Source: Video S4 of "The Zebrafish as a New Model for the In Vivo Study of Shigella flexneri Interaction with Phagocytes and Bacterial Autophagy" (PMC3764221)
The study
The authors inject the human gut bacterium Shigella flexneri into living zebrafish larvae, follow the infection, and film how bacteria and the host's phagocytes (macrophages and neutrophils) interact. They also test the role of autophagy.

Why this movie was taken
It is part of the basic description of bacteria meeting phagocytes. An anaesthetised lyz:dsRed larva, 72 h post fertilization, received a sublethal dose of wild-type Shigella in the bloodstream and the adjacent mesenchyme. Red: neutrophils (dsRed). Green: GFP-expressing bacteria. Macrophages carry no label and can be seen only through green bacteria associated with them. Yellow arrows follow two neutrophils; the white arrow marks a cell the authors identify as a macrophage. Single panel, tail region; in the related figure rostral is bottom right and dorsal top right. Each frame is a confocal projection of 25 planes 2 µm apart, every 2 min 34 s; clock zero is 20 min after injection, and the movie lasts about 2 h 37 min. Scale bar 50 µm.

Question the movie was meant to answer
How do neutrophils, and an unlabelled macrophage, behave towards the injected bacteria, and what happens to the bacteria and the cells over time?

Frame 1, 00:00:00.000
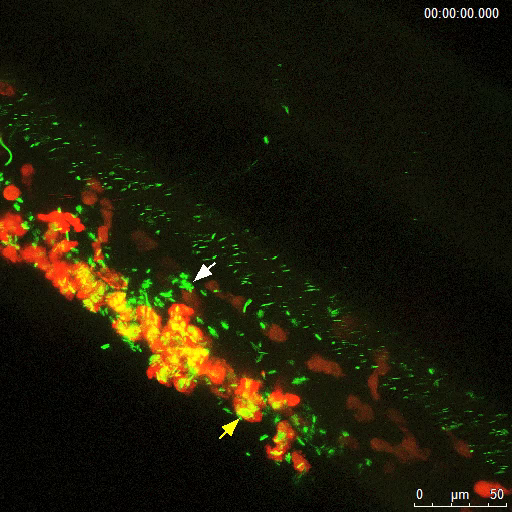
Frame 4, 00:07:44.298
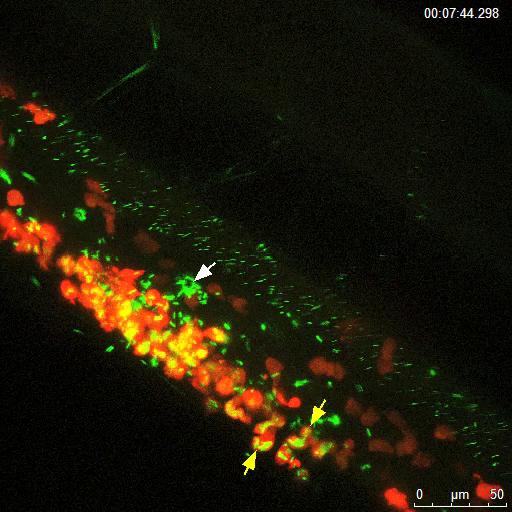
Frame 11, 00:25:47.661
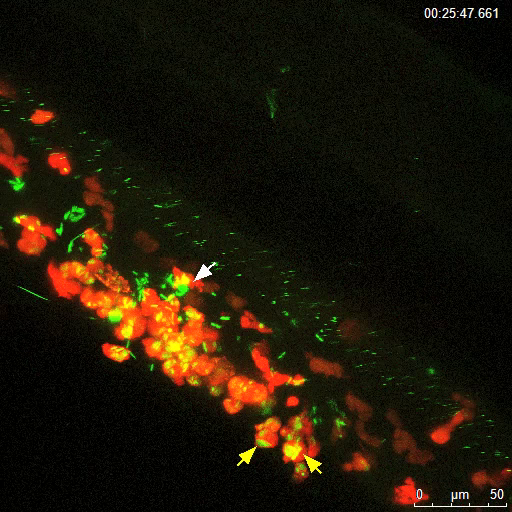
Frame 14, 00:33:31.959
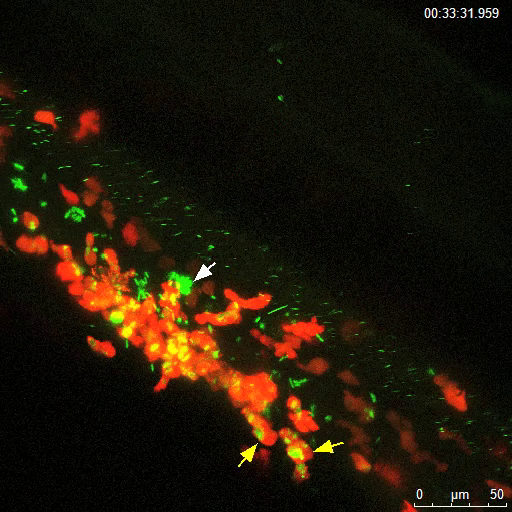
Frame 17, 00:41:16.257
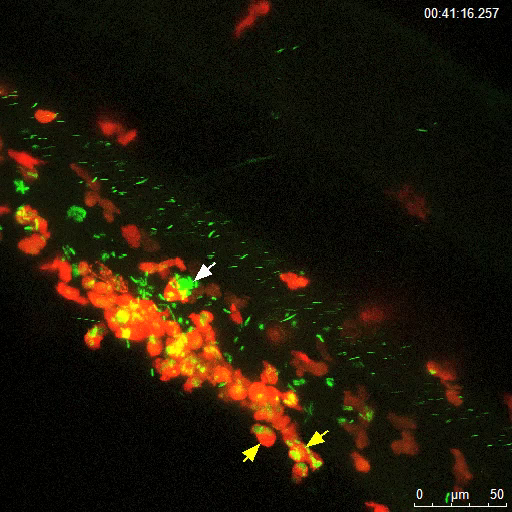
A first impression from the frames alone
One bacterium grows into an exposed branched microcolony although neutrophils cross it. Seen: one fixed rod becomes two by about 0:46 and a branched chain about 14 µm across at the end, while most bacteria in neutrophils dim. Neutrophils overlap it at about 0:31 and 0:49 and leave it bare. This is direct evidence of bacterial growth in a site that clearance misses. Inference: it may lie in another layer, behind a basement membrane, inside an unlabelled non-phagocytic cell such as endothelium or muscle, or be displayed in a way neutrophils do not recognise. Staying in place while dividing suggests attachment or confinement.

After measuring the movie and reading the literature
A lone bacterium multiplies beside busy immune cells
In one living fish larva, one Shigella bacterium held at the edge of the tail vein grew into a cluster of about four cells in two and a half hours, while neutrophils took up most other bacteria and crossed it only twice in the flattened image.

What cannot be tested comes first: the movie is flattened and has no vessel or host-membrane label, so it cannot say whether neutrophils touched this bacterium or what holds it. The growth itself can be tested, and it stands, for one lineage in one larva.

Shigella injected into this larva is mostly taken up by neutrophils. One rod was not. It sits where the density of streaming bacteria drops steeply, at the ventral edge of the caudal vein, and stays within about 3 µm for 157 minutes. It lengthens, hinges into a pair between 0:41 and 0:59, lies as two parallel rods at about 1:10, forms a compact group of about four by 1:20-1:30, then opens into a branched chain 13 µm long. Green signal rises 3.5-fold and area 3.8-fold, doubling in about 80 minutes, though more slowly at the start and end. The one sudden gain, at frame 10, vanishes in the next frame. No later step equals a whole rod. A neighbouring bare spot fades meanwhile, so the display was not brightening.

The escape from neutrophils is less striking. Red covers the object in 2 of 62 frames, with near approaches in four others. Sites on the same line are covered in a median of 0 and usually 0-4 frames, so this site was neither avoided nor unusually visited. Each image collapses about 50 µm of depth. Rare encounters and depth are sufficient; failed recognition, a membrane barrier or shelter in an unlabelled cell remain open. The chain's rough alignment with the vein is weak evidence.

Counts argue against a general rule. Of seven bare positions measured, only this one grew steadily; three vanished and three fluctuated. A green mass linked to the marked macrophage also brightened for a time, so rising signal alone is not special. None of five other movies gave a clear repeat; one S5 pair separated without forming a colony, and S6 and S7 show filled host cells hours later.

The source paper's caption allows a few uninternalized bacteria at the end, and Fig 3B shows unmarked bare bacteria late. It describes replication in macrophages and muscle. In the passages read it does not follow this rod. The nearest paper opened shows extracellular streptococcal microcolonies in zebrafish brain vessels; mycobacteria do likewise over days. What is left is a single-lineage growth record at the caudal-vein edge: a new case of a known kind, with the niche unidentified.

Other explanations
1) Inside an unlabelled non-phagocytic cell (endothelium, fibroblast). For: stays put; final axis 28-30 degrees is near the vein's about 35; the paper shows replication in muscle, though from 5 h. Against: thin branched chain rather than a filled cell outline; division within an hour; no host label. 20%. 2) Inside an unlabelled macrophage. For: macrophages are dark here. Against: no rounding, movement or ball-like packing in 157 min, unlike macrophage-held bacteria in S1, S3, S5. 7%. 3) Neutrophils touched it but did not recognise it. For: f13 and f20. Against: two brief projected passes, no depth. 8%. 4) Arrivals, gain change or focus drift. Against: no lasting jump; a neighbour fades in the same frames; the projection is deep. 3%. 5) Sheltered layer behind a basement membrane: untestable here, about 5%, and overlaps with the depth explanation.

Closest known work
Nearest: PMC12244714 (passages opened): live imaging of extracellular group B Streptococcus microcolonies in brain vessels of zebrafish larvae, persistent or transient. Same: bacteria growing as small extracellular clusters at vessels in larvae. Different: species, vessel, labelled endothelium, lumen location shown. PMC12862661 (passages opened): extracellular mycobacteria attach to brain endothelium and grow into microcolonies over days. PMC3764221 (source, opened): same larva, few bacteria left over, replication in macrophages and muscle. PMC10184671 (passages opened) and PMC5196024 (passages opened): Shigella growth or control in larvae at population scale. PMC6049935 (abstract only): E. coli in the notochord, out of leukocyte reach, yet killed. LEFT AS NEW: a single-lineage record and growth rate for one wild-type Shigella outside visible neutrophils at the caudal-vein edge within the first 3 h; not a new mechanism.

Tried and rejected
Rejected as causes of the growth: arrivals (the f10 visitor leaves at f11), gain rise, clipping. Whole-frame red registration gave jumps up to 19 px driven by moving cells and was not used; stability rests on the object's own centroid. Rejected as general: of 7 bare positions measured, only this one grew steadily; (431,371), (261,324) and (293,321) fall to zero; (225,325), (299,381) and (24,191) fluctuate, the last two with temporary rises that may be cells moving in. Rejected neutrophil avoidance: 2 covered frames here against a median of 0 and 5-95% range 0-4 at sites on the same line, so the colony was met at least as often as typical sites; coverage in the surrounding ring was slightly higher than on it (3.4% against 2.2%). Rejected S5 rod pair as a repeat. Alignment with the vein is weak: 6-8 degrees from the axis arises by chance about 1 time in 10.

